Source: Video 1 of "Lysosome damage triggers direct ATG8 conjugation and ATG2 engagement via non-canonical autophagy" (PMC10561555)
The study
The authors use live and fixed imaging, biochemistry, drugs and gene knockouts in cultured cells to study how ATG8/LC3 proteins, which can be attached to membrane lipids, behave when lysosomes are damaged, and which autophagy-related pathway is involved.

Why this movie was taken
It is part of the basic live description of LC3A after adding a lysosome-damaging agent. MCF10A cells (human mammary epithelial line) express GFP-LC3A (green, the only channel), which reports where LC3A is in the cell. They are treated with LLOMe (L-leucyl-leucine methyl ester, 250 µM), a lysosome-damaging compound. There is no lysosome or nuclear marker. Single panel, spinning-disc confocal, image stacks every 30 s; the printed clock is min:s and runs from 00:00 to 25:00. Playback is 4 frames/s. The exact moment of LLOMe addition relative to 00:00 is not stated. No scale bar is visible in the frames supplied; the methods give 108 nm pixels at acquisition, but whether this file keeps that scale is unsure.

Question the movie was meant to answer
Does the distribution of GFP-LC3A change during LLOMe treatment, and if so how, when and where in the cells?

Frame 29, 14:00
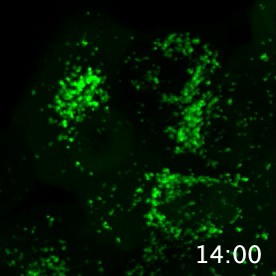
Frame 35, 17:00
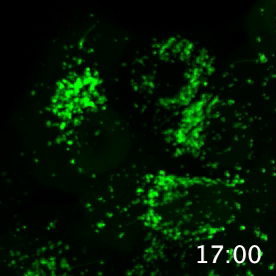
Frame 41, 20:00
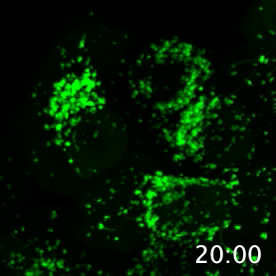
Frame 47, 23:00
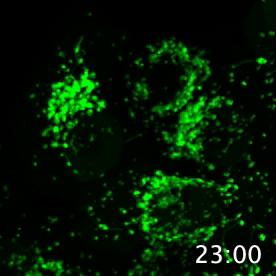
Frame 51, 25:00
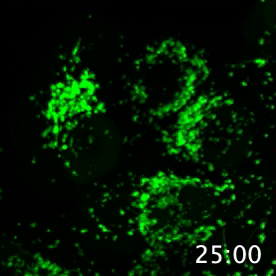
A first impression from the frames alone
A long LC3A-bearing tubule meets a punctum, runs past it and then shows a gap, as if it divided. Frames: a thread is visible from about 18:00. It bends, meets a bright punctum by 23:00, runs toward a beaded streak by 23:30, and shows a persistent gap from 24:30 with beads and a thread on the outer piece. Inference: motor pulling and scission could release an LC3A-coated carrier, and the beads could be pearling before fission. If so, cells may export part of an injured membrane with its LC3A coat while the parent stays labelled. A thinning middle or loss from the imaged volume would look the same at 30 s sampling.

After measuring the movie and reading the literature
An LC3A tubule shortens; no proven split
After lysosomes are injured, one thin LC3A-coated tube grows past a spot towards a separate beaded body, then loses its outer half within 30 seconds; the beaded body was not cut from it, and the brighter stump suggests, without proving, that the tube pulled back.

What cannot be tested comes first. One 30 s step in one movie, with the base under the clock and no z data, cannot separate pulling back from a cut followed by recoil. What can be settled is that the supposed released piece was not cut from this tubule.

Injured lysosomes here gain an LC3A coat and later put out thin LC3A tubules. The one tubule in question is visible from 17:30-18:00, kinks at 22:00, abuts a punctum at 22:30 and lies beside a beaded streak at 23:30-24:00. Between 24:00 and 24:30 its outer limb vanishes: signal falls from 16-22 above background to about zero, with noise near 1 and no jump in focus or position. The gap is real.

The beaded 'outer piece' is another body. It is already there when the tip first approaches, has its own process, and gains no signal when the limb vanishes (4692 to 4401). The tubule shows no pearling.

The stump brightens by 27-39% in that interval, depending on the method, while a neighbouring punctum is constant. In Video 4 one tubule visibly shortens, with distal signal falling 611, 100, 8 and proximal signal rising 992, 1205, 1505. In Video 6 one breaks up and leaves beads on its track without its base brightening. The present event looks more like the first.

Several results weaken this. The stump was also dim early on, at 18:00-20:00, before the tubule extended to the streak, so the late inverse relation with length (r = -0.91, nine hand-read points) is no general rule, and it depends on background choice. Not all lost signal is recovered. In Video 4 proximal signal was already rising before the shortening. A small punctum at 25:00 could be a fragment. I therefore put retraction at about 60% and scission at about 28%.

Tubules occur in 4 of 4 other LLOMe movies and were not seen by eye in the single GPN movie. There is no undamaged control.

The source paper already reports such tubules and their frequent scission, with better examples, and its model draws tubule to vesicle. So the first reader's idea is published as a general phenomenon and this instance adds nothing to it. Retraction is described for LLOMe-induced LRRK2/JIP4 tubules through RILPL1 and dynactin. All that may be new is that early LC3A tubules can also shorten reversibly, seen here in one thread plus one Video 4 case, mechanism untested. Faster stacks with a base marker and dynein inhibition would decide.

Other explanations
A. Scission with the outer part lost, carried off or recoiled: about 28%. For: these tubules undergo scission in this system (source paper; V5, V6), one 30 s step hides it, and recoil could brighten the stub. Against: streak older than the contact and no gain of signal, no beads on the track, no pearling beforehand. A small punctum at (243,227) at frame 51 could be a fragment; a similar one was already at about (251,226-228) at frames 48-50, so this is not decided.
B. Limb left the imaged volume: about 8%. The z-depth and any projection of this file are unknown. Against: neighbours keep sharpness and signal.
C. Limb fused with the streak or punctum: about 3%. They came within 1-2 px, but the streak gained no signal.
D. Compression, display or splice artefact: below 1%. The loss is coherent over at least 11 px, lasts two frames, and there is no jump in frame difference.

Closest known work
PMC10561555 (source, opened in passages): same cells, reporter, drug and tubules, with scission into vesicles reported and filmed. Differs: does not show this event; no retraction found in the passages read.
PMC12459091 (opened, passages): LLOMe-induced LRRK2-driven tubules, negative for lysosomal membrane markers, extend with JIP4 and retract through RILPL1-p150Glued/dynactin, and can resolve into vesicles. Same: extension, retraction, vesicle release after LLOMe. Differs: JIP4/LRRK2-marked, 2-6 h of LLOMe in the legends read, other cells; the source finds LC3A tubules not reduced by the LRRK2 inhibitor MLi2. What is left as new is at most reversible shortening of early LC3A tubules.
PMC11188082 (preprint of the same): search abstract only, not opened. PMC9634967: tried, not in the open collection. Bhattacharya et al. 2023: known only through the source's citation; not found by search.

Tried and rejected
Sato ridge-filter lengths merged the thread with nearby puncta, and an automatic upward ridge search ran into the puncta above; lengths are therefore hand-read. Shortest-path tracing jumped to puncta at frames 46-48 and across the gap at 50-51. A wide streak box was contaminated by passing puncta and replaced by core plus outer band, whose outer band still catches a punctum at frames 47-48; the limb band at frame 44 (2931) is a punctum cluster. The V4 and V6 box controls in a check are crossed by moving puncta (V4 punctum box 7860 to 61) and serve only as rough checks; in the second V6 loss the proximal box doubles (9447 to 19185) but a punctum there confounds it, so it is not counted. A general brightness-versus-length law was rejected. The first script failed on a missing module.

